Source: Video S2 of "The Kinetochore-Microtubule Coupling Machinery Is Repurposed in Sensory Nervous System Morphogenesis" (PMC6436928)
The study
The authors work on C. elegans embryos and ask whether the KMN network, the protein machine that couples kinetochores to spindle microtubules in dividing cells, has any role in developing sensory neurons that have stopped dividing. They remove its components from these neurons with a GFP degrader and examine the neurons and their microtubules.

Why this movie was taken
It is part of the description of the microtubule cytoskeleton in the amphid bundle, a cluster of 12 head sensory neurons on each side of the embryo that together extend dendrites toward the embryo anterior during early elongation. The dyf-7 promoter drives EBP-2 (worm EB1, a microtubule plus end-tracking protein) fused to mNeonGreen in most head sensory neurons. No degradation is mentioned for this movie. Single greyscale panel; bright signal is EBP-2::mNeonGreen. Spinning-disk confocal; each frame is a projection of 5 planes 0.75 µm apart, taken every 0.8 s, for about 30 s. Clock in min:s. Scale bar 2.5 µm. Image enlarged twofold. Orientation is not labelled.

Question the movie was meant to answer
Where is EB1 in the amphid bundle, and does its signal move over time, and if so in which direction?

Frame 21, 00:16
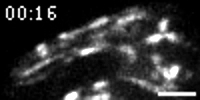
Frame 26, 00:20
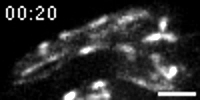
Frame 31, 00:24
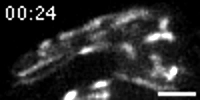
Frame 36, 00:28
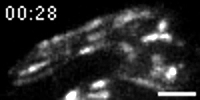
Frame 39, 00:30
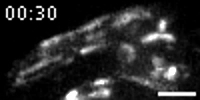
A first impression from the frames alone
An EBP-2 patch reverses, moves tipward and joins its anchored neighbour, which then brightens. Seen: the second patch creeps slowly toward the presumed cell bodies until about 22 s. It then moves roughly 0.5-0.7 µm tipward by about 28 s, at 0.1-0.15 µm/s. The upper lobe of the anchored patch stays in place and brightens around frames 37-39 as the gap between them fills. Known: in growing PVD dendrites of C. elegans, microtubule-nucleating activity rides on mobile endosomes near the dendrite tip. Inference: a mobile nucleating site may be carried tipward and coalesce with a docked one. On minus-end-out microtubules, tipward travel is minus-end directed, so dynein is a candidate. Alternatives are microtubule sliding, a cluster of slow plus ends growing tipward, or different neurites changing brightness in projection.

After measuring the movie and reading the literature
EB1 patch reverses and slides toward dendrite tips
In one worm embryo, a bright patch of microtubule-tip protein drifts slowly toward the nerve-cell bodies, then turns and slides about half a micron toward the dendrite tips just after its neighbour does the same, without visibly fusing with the patch ahead.

Limits first. This is one reversal episode in one embryo; no other EBP-2 movie exists here, and without z-planes or a membrane channel the cause cannot be tested. My own first reading, a rigid slide of the whole upper track, failed its test.

The extending amphid bundle carries two kinds of EB1 signal. Thin lower tracks send comets from the tip toward the cell bodies; my kymographs recover these at 0.25-0.5 um/s, around the paper's 0.37 um/s. The superficial upper track instead bears bright, slow clusters, which the authors note and call of unclear nature.

The reversal of cluster 2 is real. It creeps cellward at 0.029 um/s for 22 s, then moves tipward at 0.13 um/s (CI 0.10-0.16) for about 5 s. Its centre returns 0.50-0.60 um in all 15 analysis settings. Drift accounts for under 0.1 um. While the front advances, strip signal is nearly constant and shifts from rear to front, which argues against simple fading and replacement, although the patch had dimmed before the turn.

The rest needs correction. The distal patch is not fixed: it moves about 0.2 um cellward in frames 22-31. The two end as neighbours with separate peaks. The late brightening is a partial recovery, flat after bleach correction. Fusion and docking are therefore not shown.

Cluster 3 also reverses, by 0.31-0.36 um in all 15 settings. So 2 of 4 upper patches reverse clearly, a third slightly, and patch 1 does not. But they go in sequence: patch 3 has finished by frame 32, and patch 2 then travels about 0.3 um more while patch 3 is still. Correlation tests are not significant (p 0.09 and 0.25). Loose coupling, tissue pull, or independent events all remain possible.

A nucleating site would be expected to shed comets. None are detected cellward of patch 2 in frames 1-28, where injected comets of 20 grey levels are plain; after frame 28 the test is blind. Slow tipward plus-end growth is allowed by mixed polarity reported in a lower neurite, but is about three times too slow. Overlapping neurites cannot be excluded.

The paper's kymographs lie on lower tracks, so cluster motion is not reported in what I read. The nearest precedent is the PVD growth-cone organizing centre, whose clusters move tipward in kinesin-1-driven bouts and disperse while moving. What remains is a real, ambiguous, single episode.

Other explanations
1. Exchange of brightness between overlapping neurites or depths (about 25%). For: up to twelve neurites overlap; patch 2 dims before a brighter streak appears. Against: front continuous over 6-7 frames, strip signal nearly constant as it advances. Needed test: z-planes, not available.
2. Slow tipward growth of a group of plus ends (about 20%). For: patch 2 elongates tipward; the late directional score is tipward even with patch 3 left out (0.14), though patch 2's own body lies in that window; Fig. S4D reports mixed polarity in a lower neurite of this embryo. Against: 0.13 um/s is about a third of comet speed (22 um/min; my lower tracks 0.25 and 0.5 um/s).
3. Private motor transport of a cluster, nucleating or not (about 15-20%). For: the last 0.3 um of patch 2's move happens while patch 3 is still; PVD nucleating clusters broaden when moving. Against nucleation specifically: no cellward comet bias behind patch 2 in frames 1-28 (1.01; injected cellward comets of 10 or 20 grey levels give 1.26 or 2.03). This test is blind after frame 28 (30-level injections do not flip it) and weak for tipward comets (10 levels: 1.05). Against docking/coalescence: separate peaks. In PVD, tipward motion is by kinesin-1 on plus-end-out microtubules, so dynein is not the default candidate.
4. Stage drift or display artefact (<5%): checks.

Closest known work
Nearest, opened: PMC7375809, PVD growth-cone MTOC: GIP-2/RAB-11 clusters move tipward in bouts by kinesin-1, disperse while moving, re-cluster by dynein. Same: tipward move of a cluster that broadens. Different: EBP-2 only, other neurons, a cellward phase first, a neighbour also reversing, no comets shown from this patch.
PMC9714909 (opened): PVD MTOC vesicles and PTRN-1 translocate forward together. Same: group translocation. Different: neuron and markers.
PMC11238089 (opened): same lab attributes embryonic amphid EBP-2 dynamics mainly to nucleation at the ciliary base; mid-bundle clusters not discussed in passages read.
PMC6400498 (opened): epidermis tows amphid dendrite tips; no EB1 in passages read.
PMC8190072 (opened, no matching passage). PMC4739764, PMC3591006: abstracts only.
Left as new: only that two EBP-2 clusters in one embryonic amphid bundle reverse from cellward to tipward in sequence.

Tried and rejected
First kymograph line missed the upper track; redrawn. Automatic gap finding failed in frames 38-39; not used there, boundary set by hand. Patch-3 Gaussian centres were too noisy (slope CI includes zero); centroid and profile matching used instead. Rear-patch reversal of 0.4 um by edge shrank to 0.14 um by profile matching, so it is no longer counted as clear. One rigid shared slide was tested and rejected. Late comet score is not usable. Global drift rejected.

